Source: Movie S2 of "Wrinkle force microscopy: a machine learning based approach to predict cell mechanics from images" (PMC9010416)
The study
The authors culture cells on a soft silicone (PDMS) substrate whose plasma-hardened surface can wrinkle reversibly under cell forces. They train a generative adversarial network on paired images and measured traction forces, so that forces can be estimated from microscope images.

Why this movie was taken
It is one of four sample time-lapses of the force estimation. The cells are mouse embryonic fibroblasts (MEF), on CY 52-276 silicone mixed 1.1:1 (parts A:B); no drug treatment is mentioned. There is a single panel: a grey microscope image (phase contrast in the methods) with overlays. Arrows give the direction and size of the estimated traction force at grid points; their colour follows the bar, 0 (dark blue) to 200 Pa (dark red). The magenta lines are not explained in the movie legend; they are most likely the wrinkles extracted by software. The arrows are estimates, not direct measurements. 5 min per frame, 25 frames. Scale bar 20 µm.

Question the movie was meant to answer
What traction forces does the system estimate across the field, and do they and the wrinkles change over time?

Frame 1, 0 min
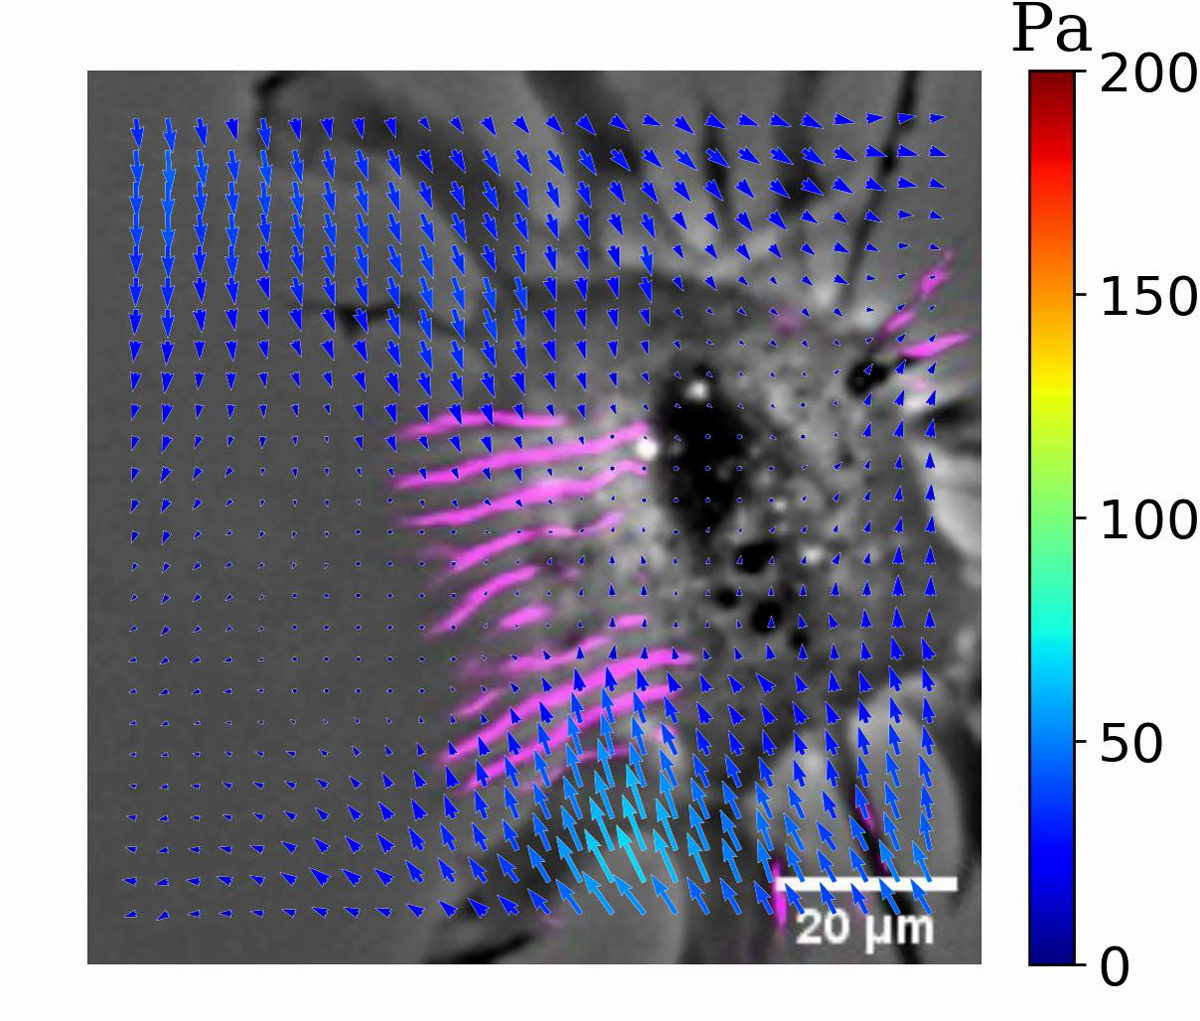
A mouse embryonic fibroblast is gripping soft silicone and holding it under contractile tension. In fibroblasts generally, myosin II pulls on actin stress fibres, and integrin-based focal adhesions pass that pull to the substrate, drawing it inward from the cell's edges. Here the stiff skin on the silicone buckles when compressed, with ridges forming roughly at right angles to the squeeze, so wrinkles act as a live readout of contractility. The movie asks how large the inferred tractions are and whether they hold steady or shift as the cell remodels its adhesions and actomyosin.

At the start the cell is already contracting. Its granular, vesicle-rich body spreads into broad peripheral extensions, and a stack of near-parallel wrinkles (probably the marked lines) runs out from one flank onto bare substrate. Estimated tractions converge on this stack from both sides, across the ridges, as expected if the cell is shortening the surface along that axis. The strongest, roughly 60–70 Pa, lie beside the lower wrinkles near the cell margin; tractions under the cell body are near zero, consistent with opposing pulls balancing there. The moderate arrows over seemingly cell-free substrate are harder to assign to adhesions and may reflect the network's smooth prediction or pulling from outside the field.

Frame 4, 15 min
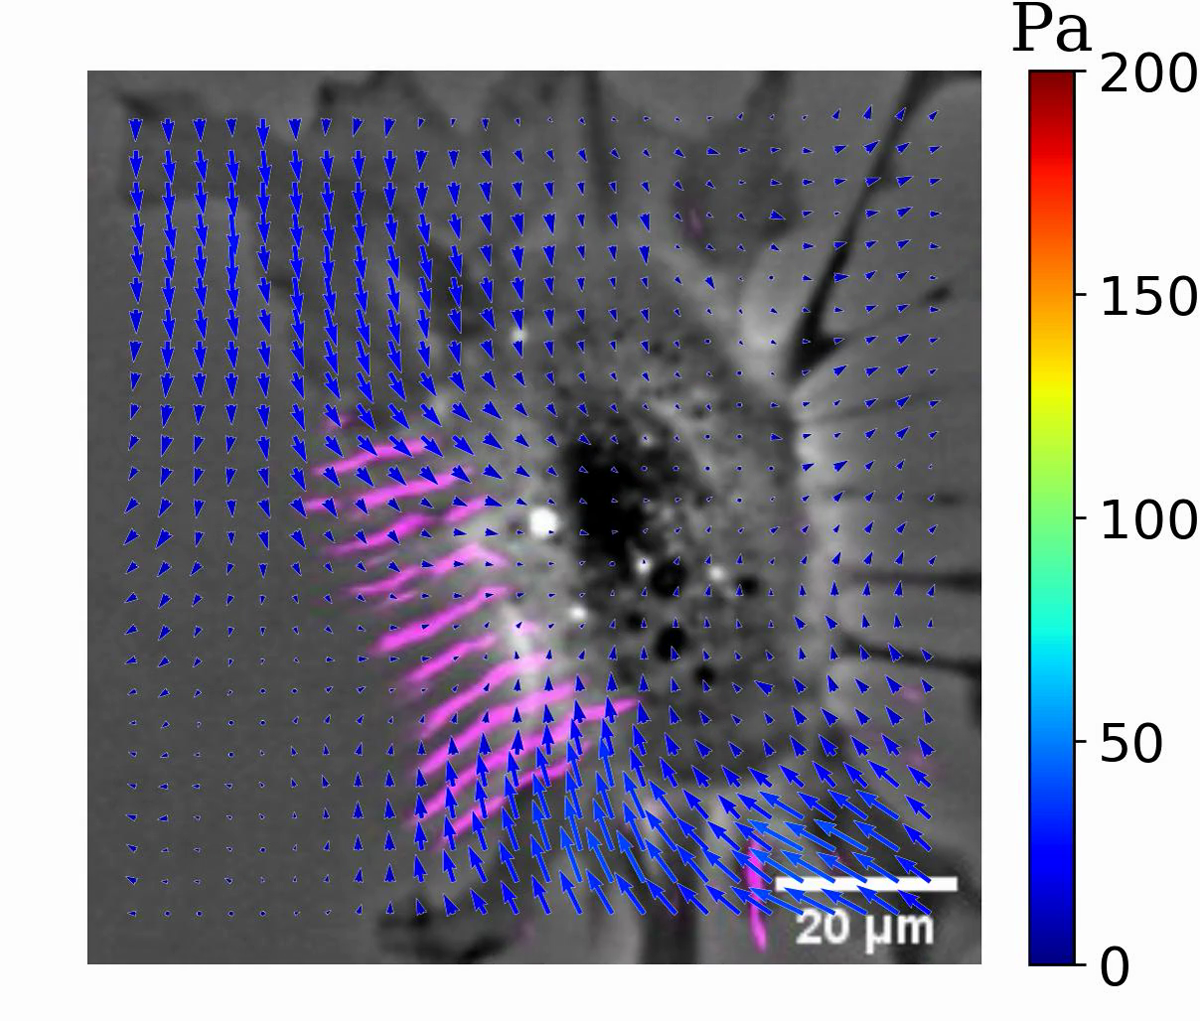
The fibroblast is migrating, moving its body about 10 µm toward the wrinkled flank in 15 min, or roughly 0.7 µm/min. The broad extension ahead of the body spreads outward onto previously bare silicone, probably by actin polymerisation and new adhesions. The opposite margin withdraws into a smooth concave edge, leaving thin strands that are likely retraction fibres. Some stage drift is possible, but drift alone cannot reshape the margins.

The wrinkles travel with the cell. The stack splits into two groups by 5 min as its middle ridges disappear, then is nearly continuous again by 15 min, so the cell is probably relaxing and re-establishing tension locally as adhesions turn over. The estimated peak near the lower wrinkles falls from about 70 Pa to 35–40 Pa by 5 min and recovers only slightly, to about 45 Pa.

Arrows ahead of the cell kept their direction and did not strengthen as the extension arrived, favouring smoothed prediction over local adhesion there.

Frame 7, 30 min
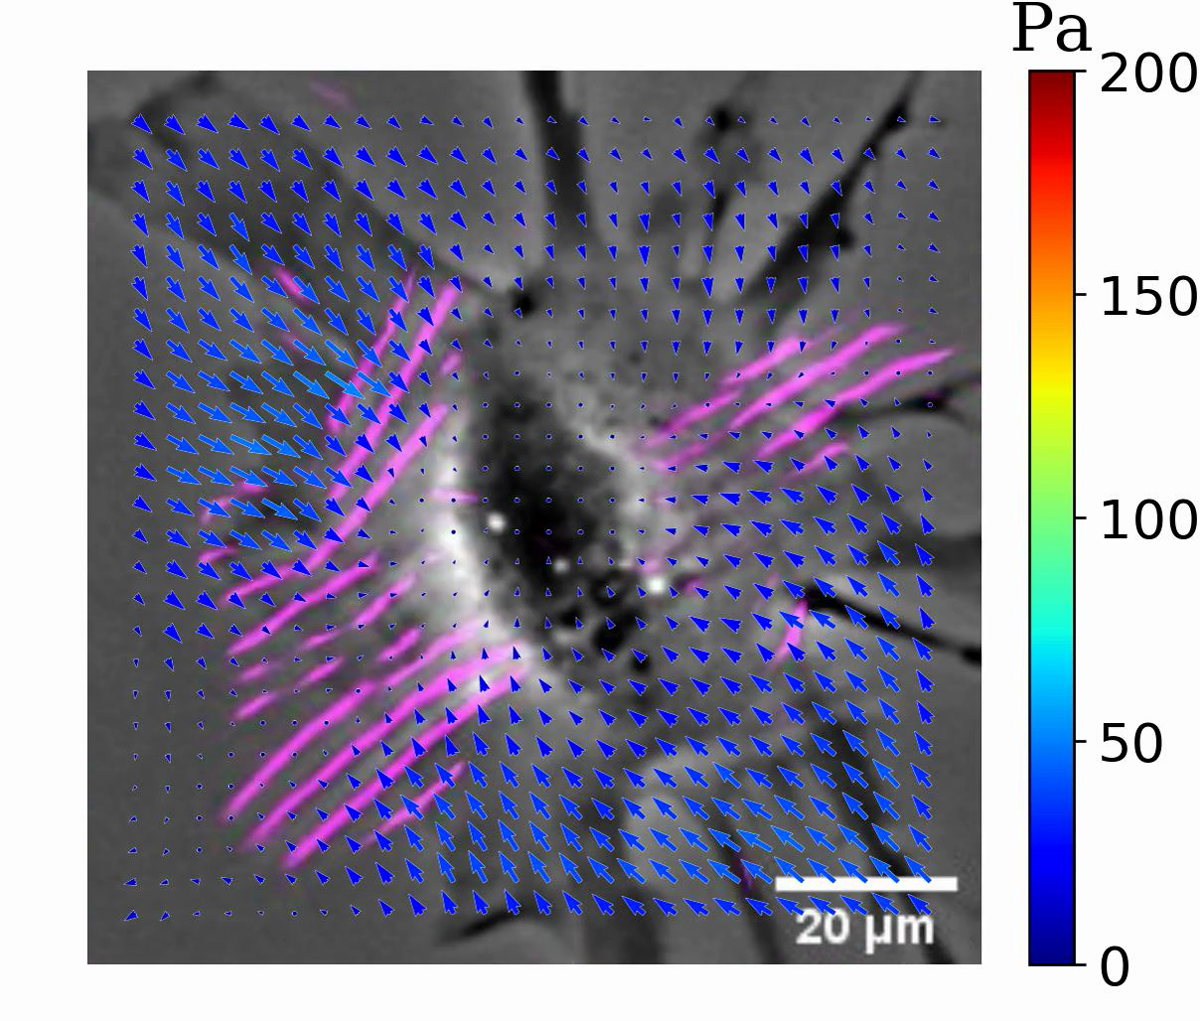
The fibroblast now contracts on both sides of its body, having pulled mainly on one flank before. By 20 min a second stack of ridges appears on the withdrawing side, near the thin strands, then persists closer to the body. Those strands are probably still anchored, so actomyosin shortening against them would compress the silicone there. The body moves about another 7–8 µm in the original direction and ends more compact, with a bright phase halo along its leading flank that suggests a thicker, steeper margin.

The fastest change comes between 25 and 30 min. A thin lamella with a dark, possibly ruffling edge has appeared ahead of the leading flank by 25 min, where arrows are still weak. By 30 min it has spread further outward, steeply angled ridges have formed at its base, and estimated traction over it rises to about 50 Pa and turns toward the body, across the new folds. Adhesions under this new sheet have probably come under load. Here the arrows do follow local deformation, unlike those ahead of the cell earlier, but the network reads wrinkles, so this is not independent confirmation. On the trailing side, weak outward arrows turn inward.

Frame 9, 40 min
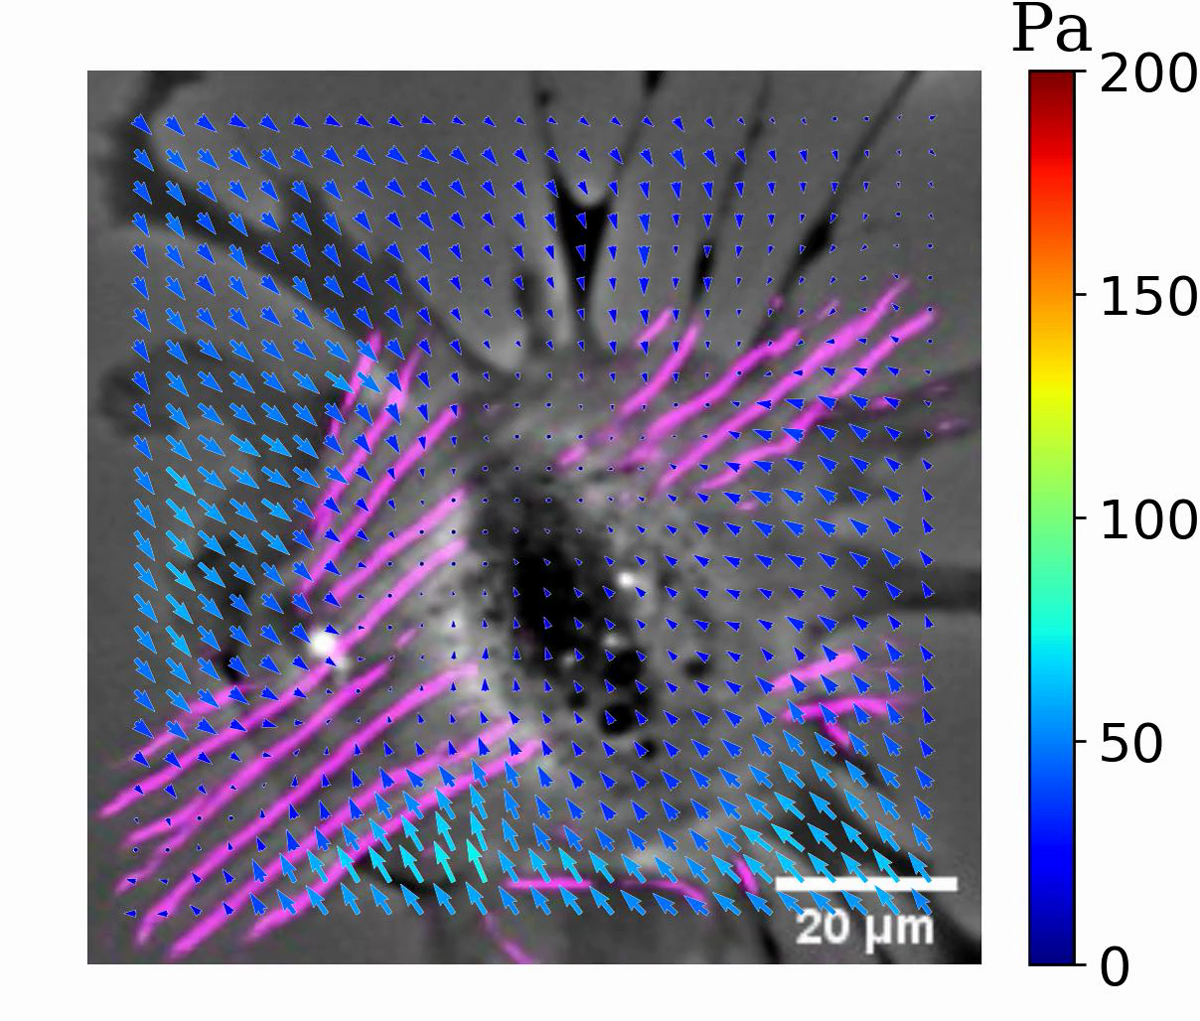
The fibroblast briefly eases its pull, then contracts more strongly than at any point so far. At 35 min the steep leading ridges and the trailing stack are thinner and estimated tractions drop to about 40 Pa, so the grip gained at 30 min was not steady. By 40 min the leading ridges run much farther out, the trailing stack gains folds, and traction reaches roughly 75 Pa beside the lower wrinkles.

The cell is also flattening and changing course. Its leading halo fades as the margin thins, and its body travels about 9 µm, now toward the lower margin rather than the leading flank. The upper edge is left behind as concave arcs between long strands, typical of tensioned membrane and cortex held at persistent adhesions. Spreading probably recruits more adhesions and actomyosin, which would explain the stronger pull.

The lamella on the leading flank persists through the dip, with a thick dark edge at 35 min, then advances as lobes beyond the leading wrinkles by 40 min. Inward arrows of up to 60 Pa lie over these lobes, so thin, adherent cytoplasm rather than bare silicone probably carries part of that pull.

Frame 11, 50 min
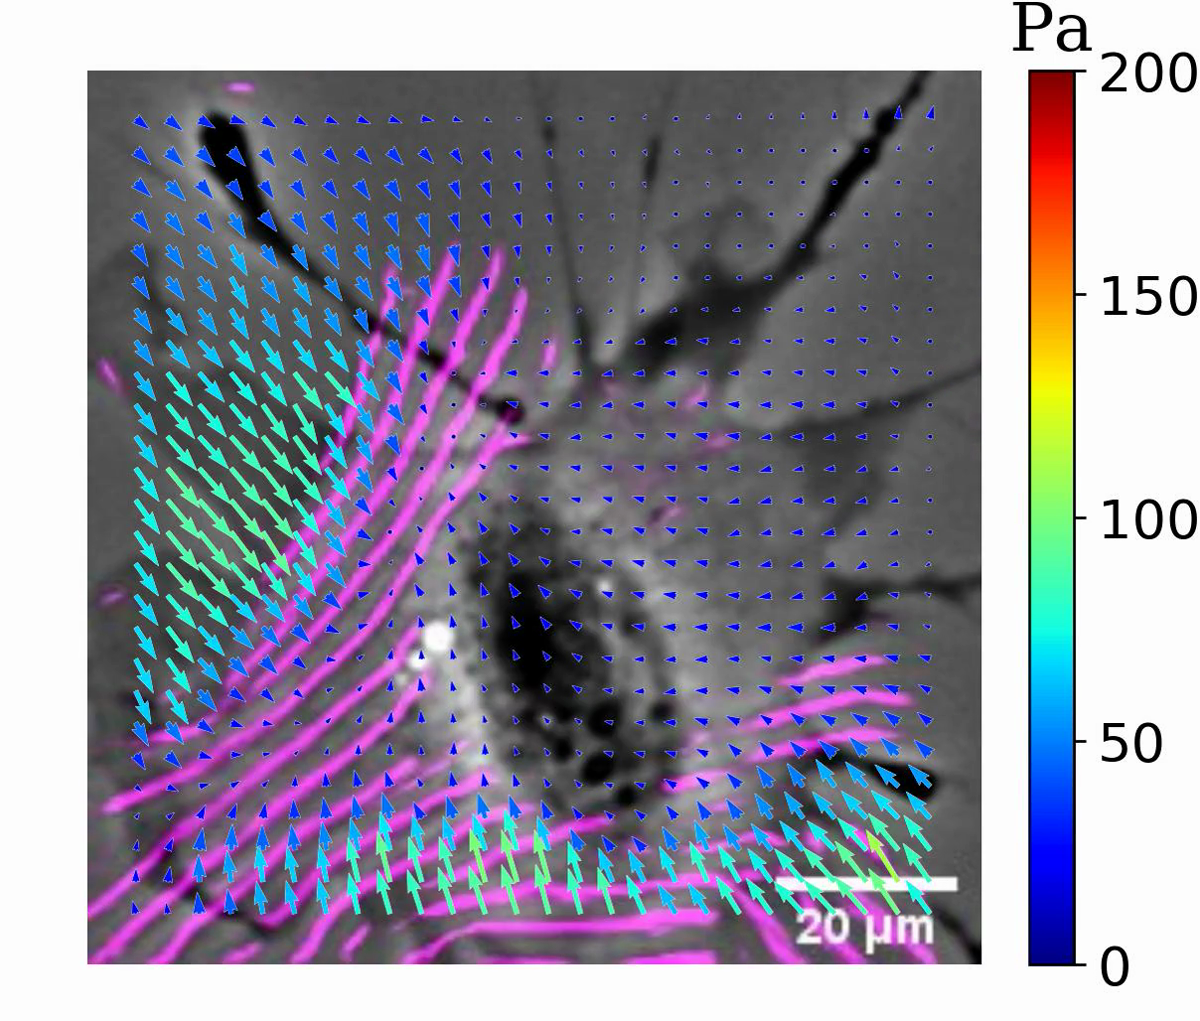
The fibroblast lets go on one side and pulls harder on the others. By 45 min the ridges beside its upper trailing margin have mostly gone, and tractions near the lower margin dip to about 50–60 Pa. By 50 min the leading ridges join into a continuous arc curving around the body, and new folds cross the lower margin. Estimated tractions reach about 90 Pa on the leading flank and 110 Pa at the lower trailing corner, the highest so far, though that peak sits near the field edge.

The upper strands thin, and one long process draws back to a rounded tip, probably because its adhesions are releasing. Tension may then shift to the remaining anchors. The strongest leading arrows overlie a thin, striated fan, supporting adherent lamella there.

A bright particle on the leading flank moves about 12–13 µm inward toward the body, roughly 9 µm of it in the first 5 min, while the body itself moves about 6 µm in a different direction, toward the lower margin. The particle is therefore not simply carried with the body. Retrograde actin flow beneath the membrane could transport it, but loose debris is possible.

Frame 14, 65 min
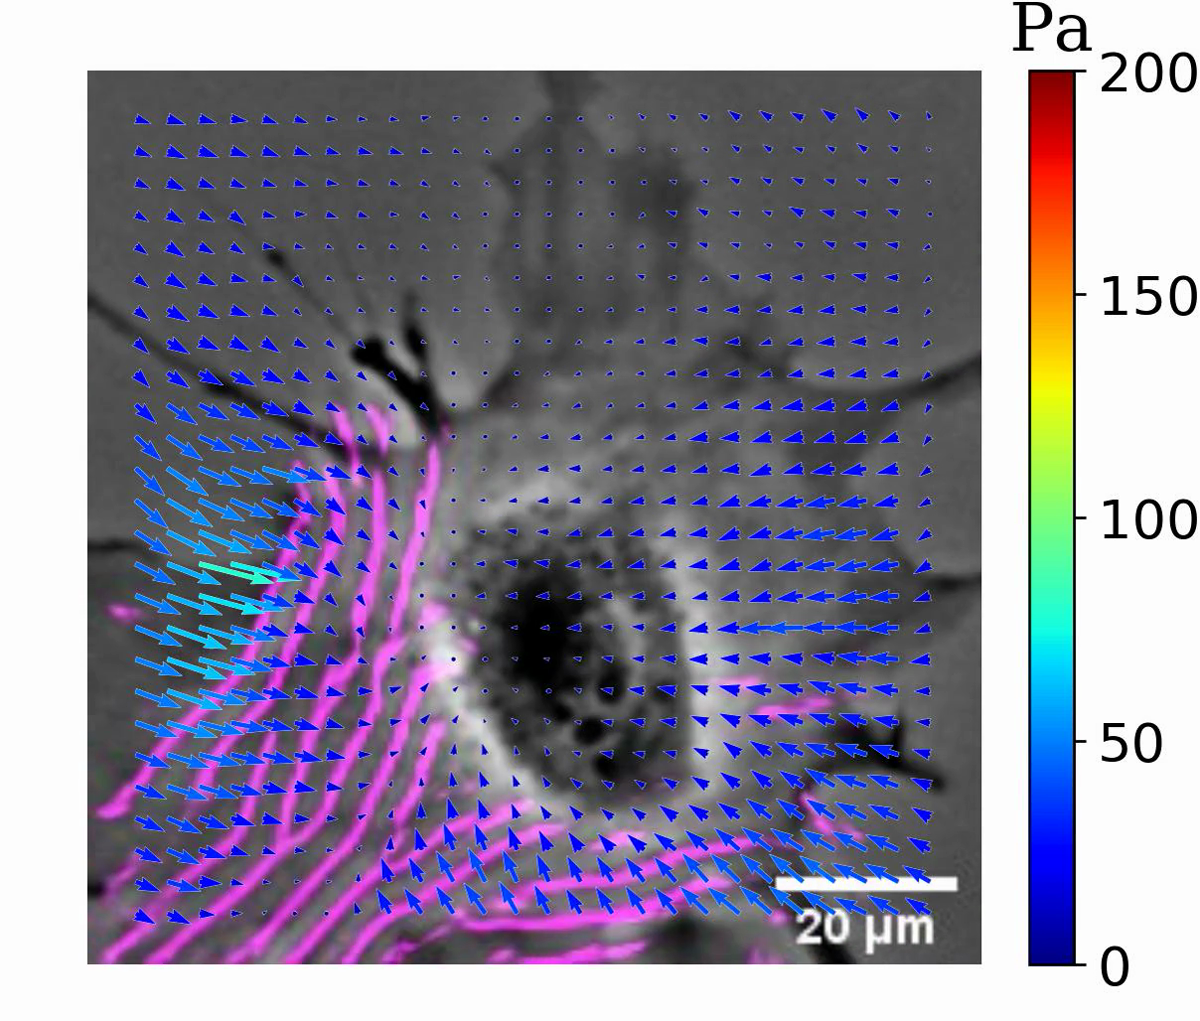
The fibroblast contracts to its strongest pull so far, then relaxes and reorients. At 55 min estimated tractions reach roughly 120-130 Pa on the leading flank and 130-140 Pa along the lower margin. By 65 min they fall to about 75 and 40-50 Pa, and the lower trailing ridges mostly vanish. Adhesion release or reduced myosin activity could each explain this.

With the lower pull weakened, the leading ridges swing upright and the arrows across them turn, now opposed by inward arrows of up to 40 Pa from the trailing flank. Contraction therefore runs more directly across the cell, whose body rounds and thickens, with a brighter halo.

The upper processes also retract. The long one rounds up at its tip and shortens by about 30 µm in 15 min, probably after detaching. Between them a thin, striated lamella spreads outward, likely driven by actin polymerisation. It raises no wrinkles and has near-zero estimated traction, so its adhesions probably bear little load yet.

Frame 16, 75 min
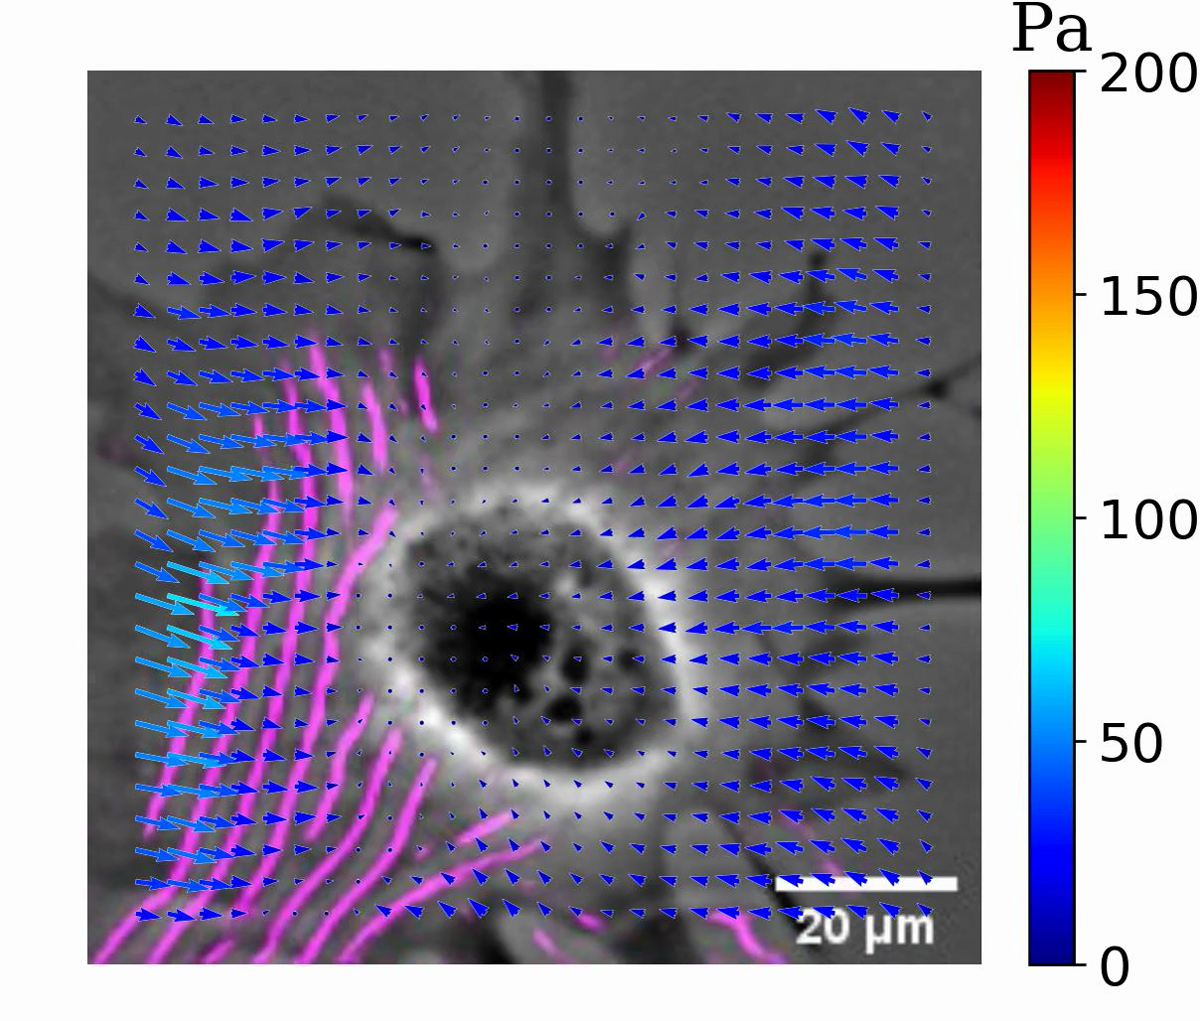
The fibroblast is giving up its lower pull and now contracts mainly along one axis, between its leading and trailing flanks. The lower ridges thin by 70 min and mostly vanish by 75 min, as estimated traction there falls from 40-50 to about 20-25 Pa. Part of that margin withdraws into a concave arc exposing bare silicone, so adhesion release now looks likelier than reduced myosin activity alone. The leading ridges stand more upright under roughly 60-65 Pa, against 30-40 Pa directed inward from the trailing flank. The body shifts about 4-5 µm toward the leading side beneath a more continuous halo, suggesting steep, thick edges.

The upper edge is still being rebuilt. The branched remnant of the retracting process shrinks into the cell, and by 75 min a thin lamella with a dark, possibly ruffling edge occupies that region. Meanwhile, the lamella that spread earlier retreats to a narrow stalk between concave arcs. Its advance was therefore transient, as expected if its adhesions never matured under load.

